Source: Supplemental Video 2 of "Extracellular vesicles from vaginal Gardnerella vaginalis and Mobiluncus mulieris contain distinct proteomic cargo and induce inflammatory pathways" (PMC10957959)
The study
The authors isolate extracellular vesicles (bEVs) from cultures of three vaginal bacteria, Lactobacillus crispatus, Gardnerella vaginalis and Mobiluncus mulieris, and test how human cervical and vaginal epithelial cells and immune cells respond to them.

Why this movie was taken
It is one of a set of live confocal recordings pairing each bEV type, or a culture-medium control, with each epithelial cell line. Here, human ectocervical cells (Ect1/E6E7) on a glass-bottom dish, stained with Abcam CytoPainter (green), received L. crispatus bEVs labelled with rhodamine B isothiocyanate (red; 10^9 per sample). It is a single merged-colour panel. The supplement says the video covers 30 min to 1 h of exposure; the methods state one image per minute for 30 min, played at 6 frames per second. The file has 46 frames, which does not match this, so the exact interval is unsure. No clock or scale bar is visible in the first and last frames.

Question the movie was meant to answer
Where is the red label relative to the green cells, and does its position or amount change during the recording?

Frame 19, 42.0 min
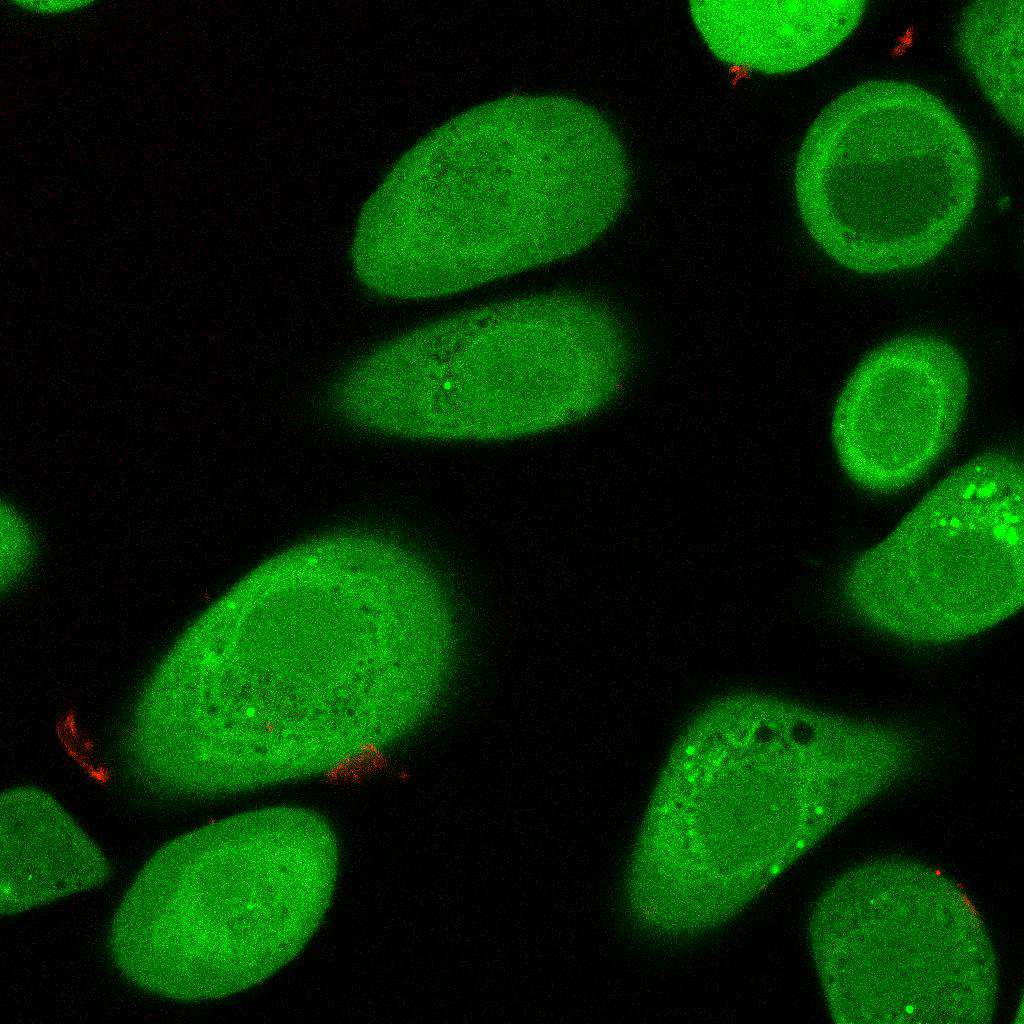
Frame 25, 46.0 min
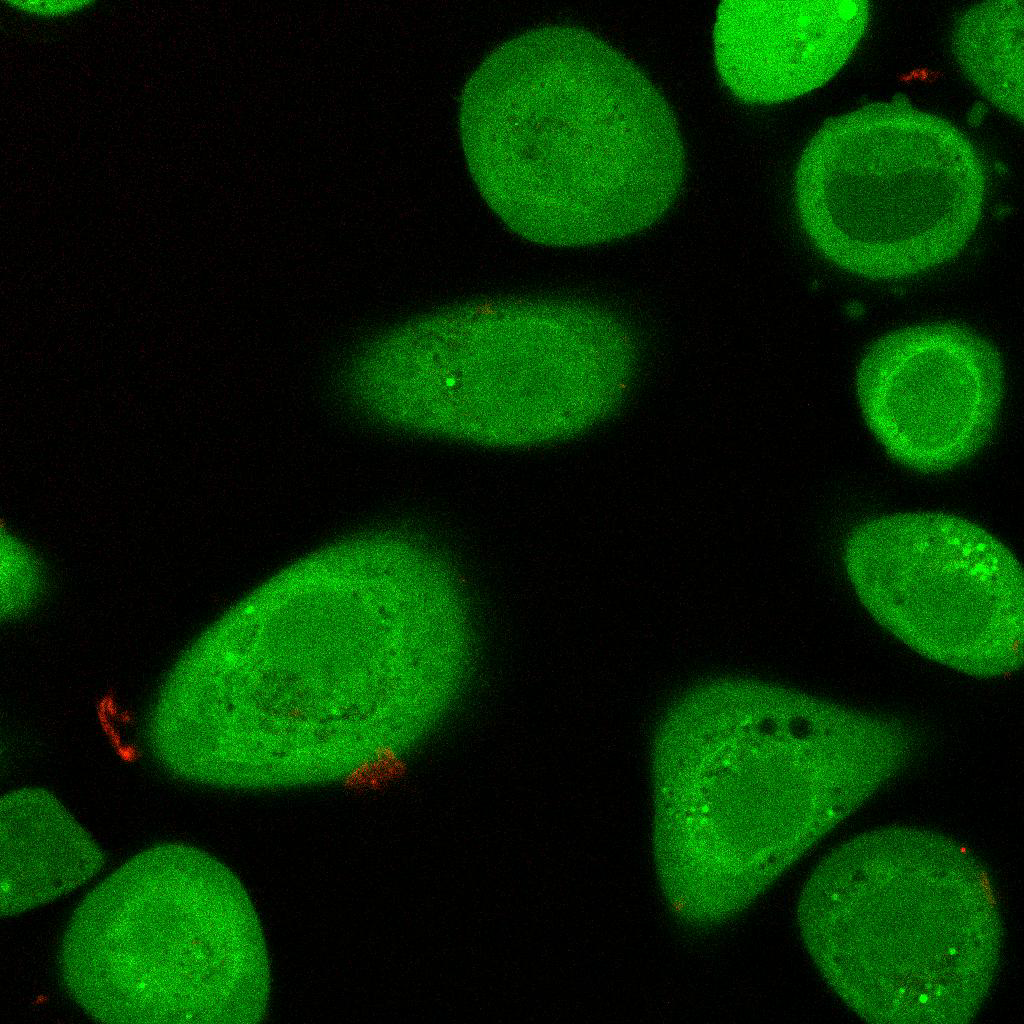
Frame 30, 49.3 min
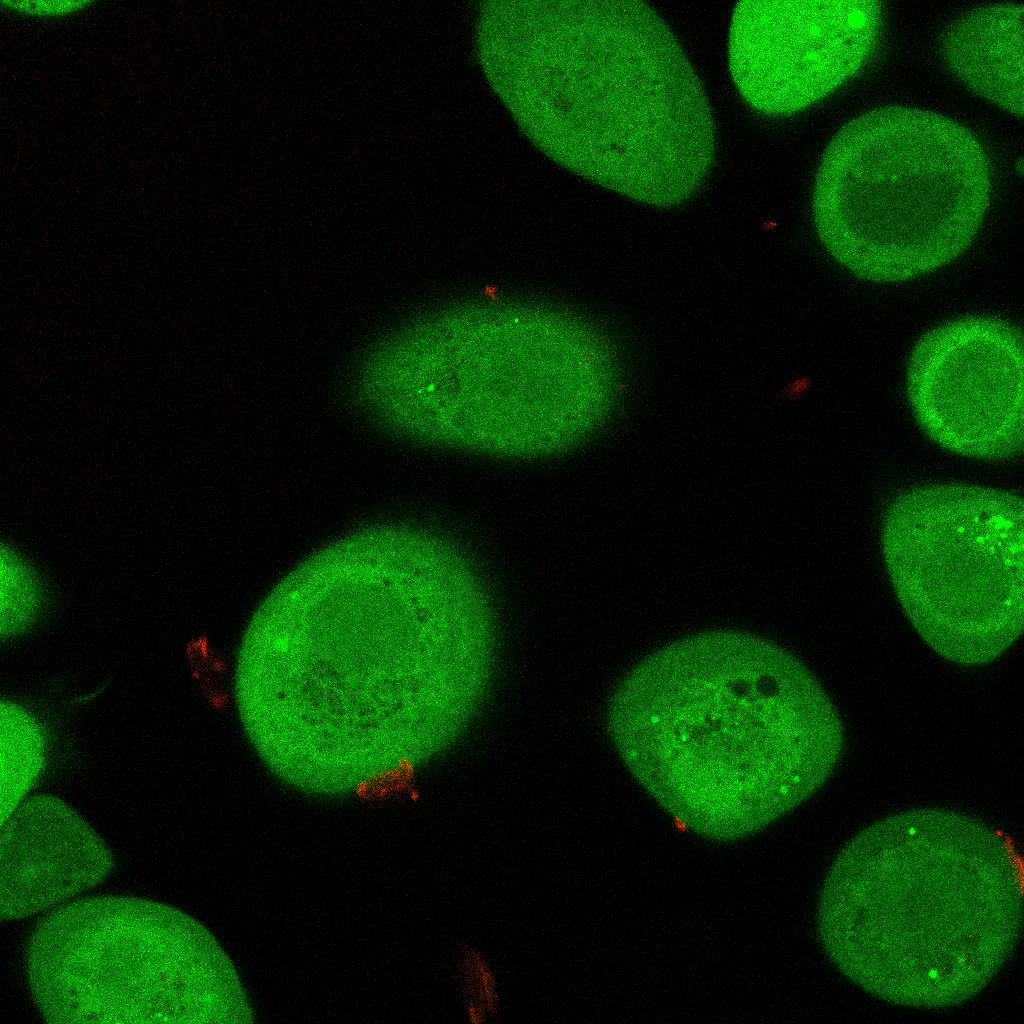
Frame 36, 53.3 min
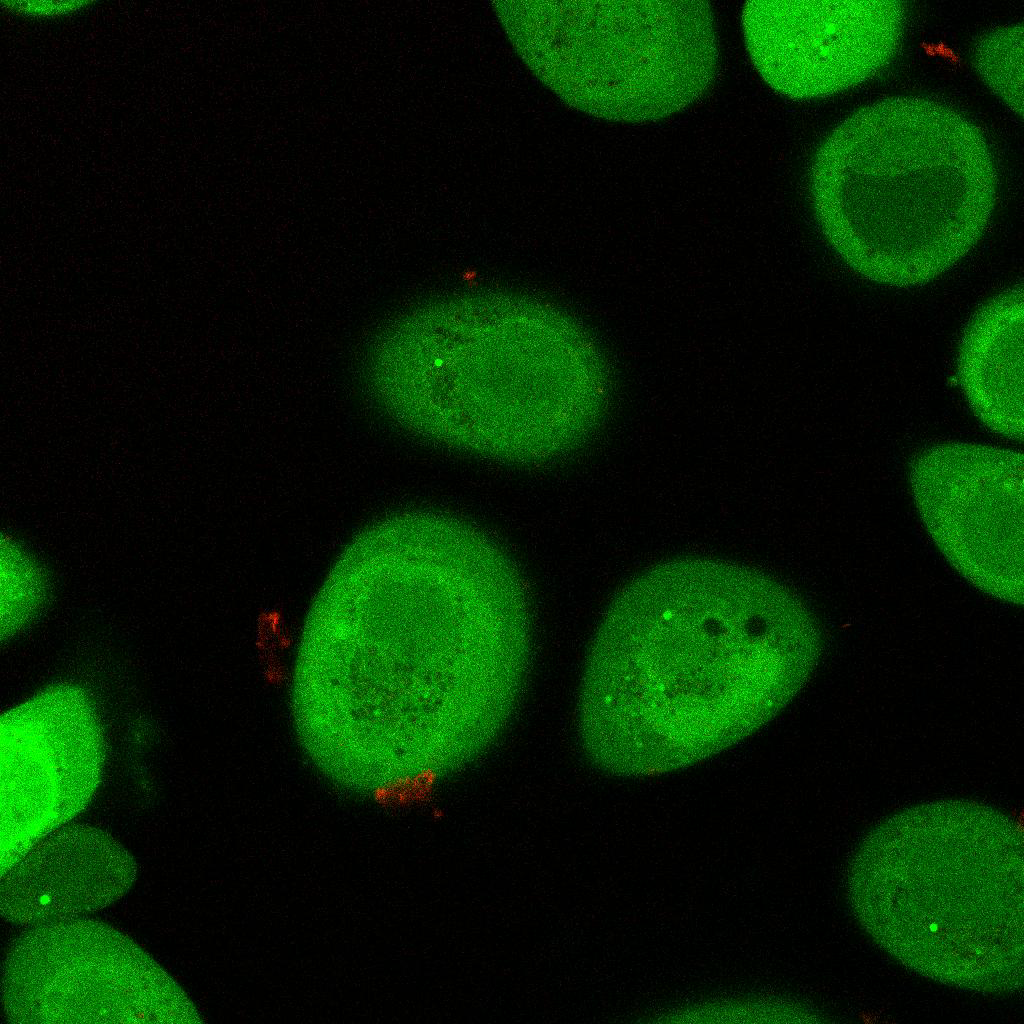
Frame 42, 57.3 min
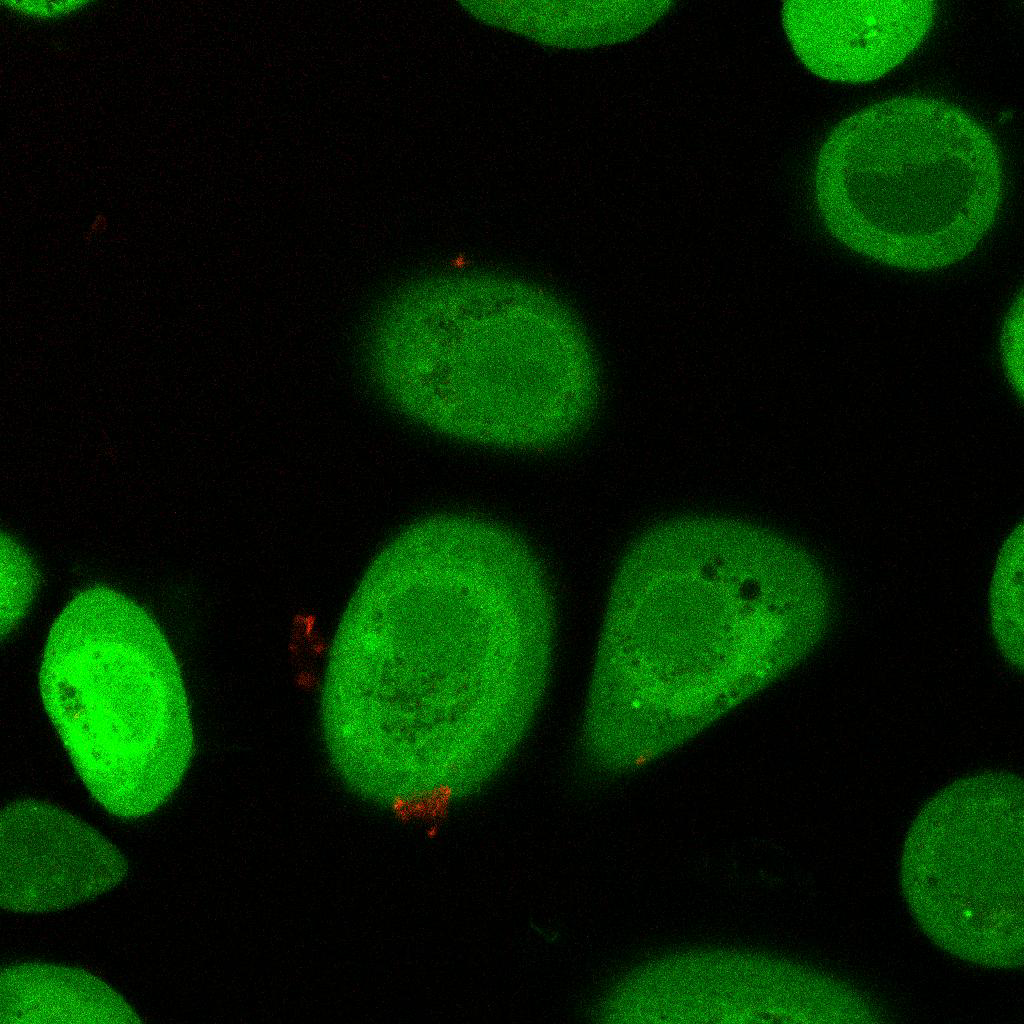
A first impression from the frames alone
Rounding follows close cell-cell approach in several pairs, resembling contact inhibition of locomotion. The notes explain rounding by adhesion release but give no trigger. In the frames, the upper-left cell comes close to the central cell by about 42-43 min, rounds by 45 min and leaves upward. The lowest-left cell closes on the largest cell by about 37-39 min, rounds and backs away. The two-vacuole cell's corner nearly touches the lower-right cell at about 44-46 min, then it becomes a disc and leaves. The bright lower-left cell presses on the dim cell at about 51-54 min, rounds and separates. Contact inhibition (touch, collapse of the protrusion, repolarisation) is known in other motile cells; applying it here is inference. It would make the rounding a neighbour effect rather than a vesicle effect. A field-wide cause is possible because several events cluster at 42-50 min.

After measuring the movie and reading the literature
Some cells turn back after a near-touch
In this movie two of the four named pairs of cervical cells came very close, after which one cell rounded up and moved away, but the other two pairs did not follow that order, cells also rounded with nobody near, and neither of two sister movies showed a robust link between closeness and rounding.

The tests that the claim needs came out weak. If touching a neighbour triggers rounding, rounding should start near neighbours more often than chance. It does so in none of three movies: 3 of 6 episodes here (p = 0.21), 8 of 11 in the medium control SV11 (p = 0.35), 4 of 8 in SV1 (p = 0.66). A finer test on seven cells here gave p = 0.04 at a 15 px gap, but 0.059-0.199 at the other cut-offs except one near-identical value (0.039 on repeat at 15 px). Contact and front collapse could not be tested, because nothing marks membrane, actin or adhesions.

What is seen: in 2 of 4 named pairs one cell approaches, reverses, rounds and leaves. The upper-left cell closes from 166 to 10 px on the central cell, reverses at frame 18 and rounds (aspect ratio 1.82 to 1.09, frames 17-24). The lowest-left cell closes to 2 px on the largest cell, reverses at frame 14 and rounds mainly at frames 19-24, partly cut by the edge. A small unlisted cell also rounds after touching. Drift is small.

The other two pairs differ. The two-vacuole cell is not advancing on its partner and completes about 73% of its shape change before closest approach. The bright lower-left cell touches and separates, becoming longer rather than rounder.

Further evidence against: the largest cell elongates at contact and rounds once its neighbour is 32 px or more away; the central cell keeps rounding at 54-73 px. Aspect ratio fell by >0.2 after 3 of 9 approaches against 36% of all windows. Only 1 of 4 assessable approaching cells reversed here, 0 of 5 in SV11, 3 of 8 in SV1. In favour: the near-neighbour rounding excess vanishes when the movie is reversed (-0.027 vs +0.001), untested for significance.

Rounding in the medium control argues against a vesicle cause, though that field is crowded.

The paper uses the movies for uptake, with one remark on cell shape. Supplemental Fig. 2 places this movie's first frame in the 'Endo' row although the caption says ectocervical, so the line is uncertain.

Contact inhibition, including mixed outcomes and suppression by E-cadherin, is well described (PMC4552721), and HaCaT collisions have been tracked (PMC6589087). At most the cell line would be new. I judge ordinary motility with occasional avoidance most likely (about 70%), contact inhibition in two or three pairs about 20%.

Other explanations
(a) Contact inhibition of locomotion in pairs 1 and 2, possibly the small right-hand cell: about 20%. For: reversal at 2-13 px outline gap and fast retreat; a thin lamella could bridge 10 px. Against: 2 of 4 named pairs; only 1 of 4 assessable approaching cells reversed by the fixed rule (the pair-2 cell is edge-cut and not assessable there); pair 1 reverses before minimum gap; partners respond differently (the largest cell elongates); touching lamellae and front collapse are not resolved; association not robust to cut-off and absent in SV11. (b) Field-wide cause such as light or medium: about 5%. For: several events in f17-31 and median speed 7.3 px/frame at f25 against 3.0-5.9 at the other sampled frames. Against: onsets differ (f11-12, f17, f22, steady from early). (c) Vesicle effect: about 3%. Against: rounding is as frequent in the medium control, and the upper-left and lowest-left cells carry no visible clump. Vesicle dose per cell was not measured. (d) Focus, drift or segmentation artefact: about 2%.

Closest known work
Nearest opened: PMC4552721 (passages). Same: colliding cells either stick or separate; nearly 80% of migratory and 40% of premigratory neural crest collisions show contact inhibition, and E-cadherin suppresses it. Differs: Xenopus crest, junctions and forces measured. PMC6589087 (passages): HaCaT, fibroblast and fibrosarcoma collisions tracked; rapid separation only for fibrosarcoma meeting HaCaT. PMC4761371 (review, passages): defines contact, protrusion collapse, repolarisation, separation; the first two are not resolved here. PMC10881163 (passages): persistent keratinocyte migration with trailing-edge retraction; no collisions in passages read. PMC11084578 (abstract opening only): ectocervical HPV-16 cell migration under smoke condensate. Left as new: at most an untested example in this cervical line; seven searches found no report of Ect1 or End1 collision outcomes, which is thin evidence of absence.

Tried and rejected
First segmentation printed nothing; replaced, then redone with higher threshold because cells merged in SV11. SV11 is crowded (7 of 258 frames with gap >40 px) and its tracks still break, so its null is weak. Cut-off scan: p = 0.04 is not robust. Episode-onset test: no enrichment in any movie; time-reversed episodes also none (1/4, 4/7, 4/12). High gain showed no resolved bridging lamella in pairs 1 and 3. The SV1 event table, cut off in a check, was completed in a check. Not possible here: membrane marker, clock, dozens of isolated collisions.

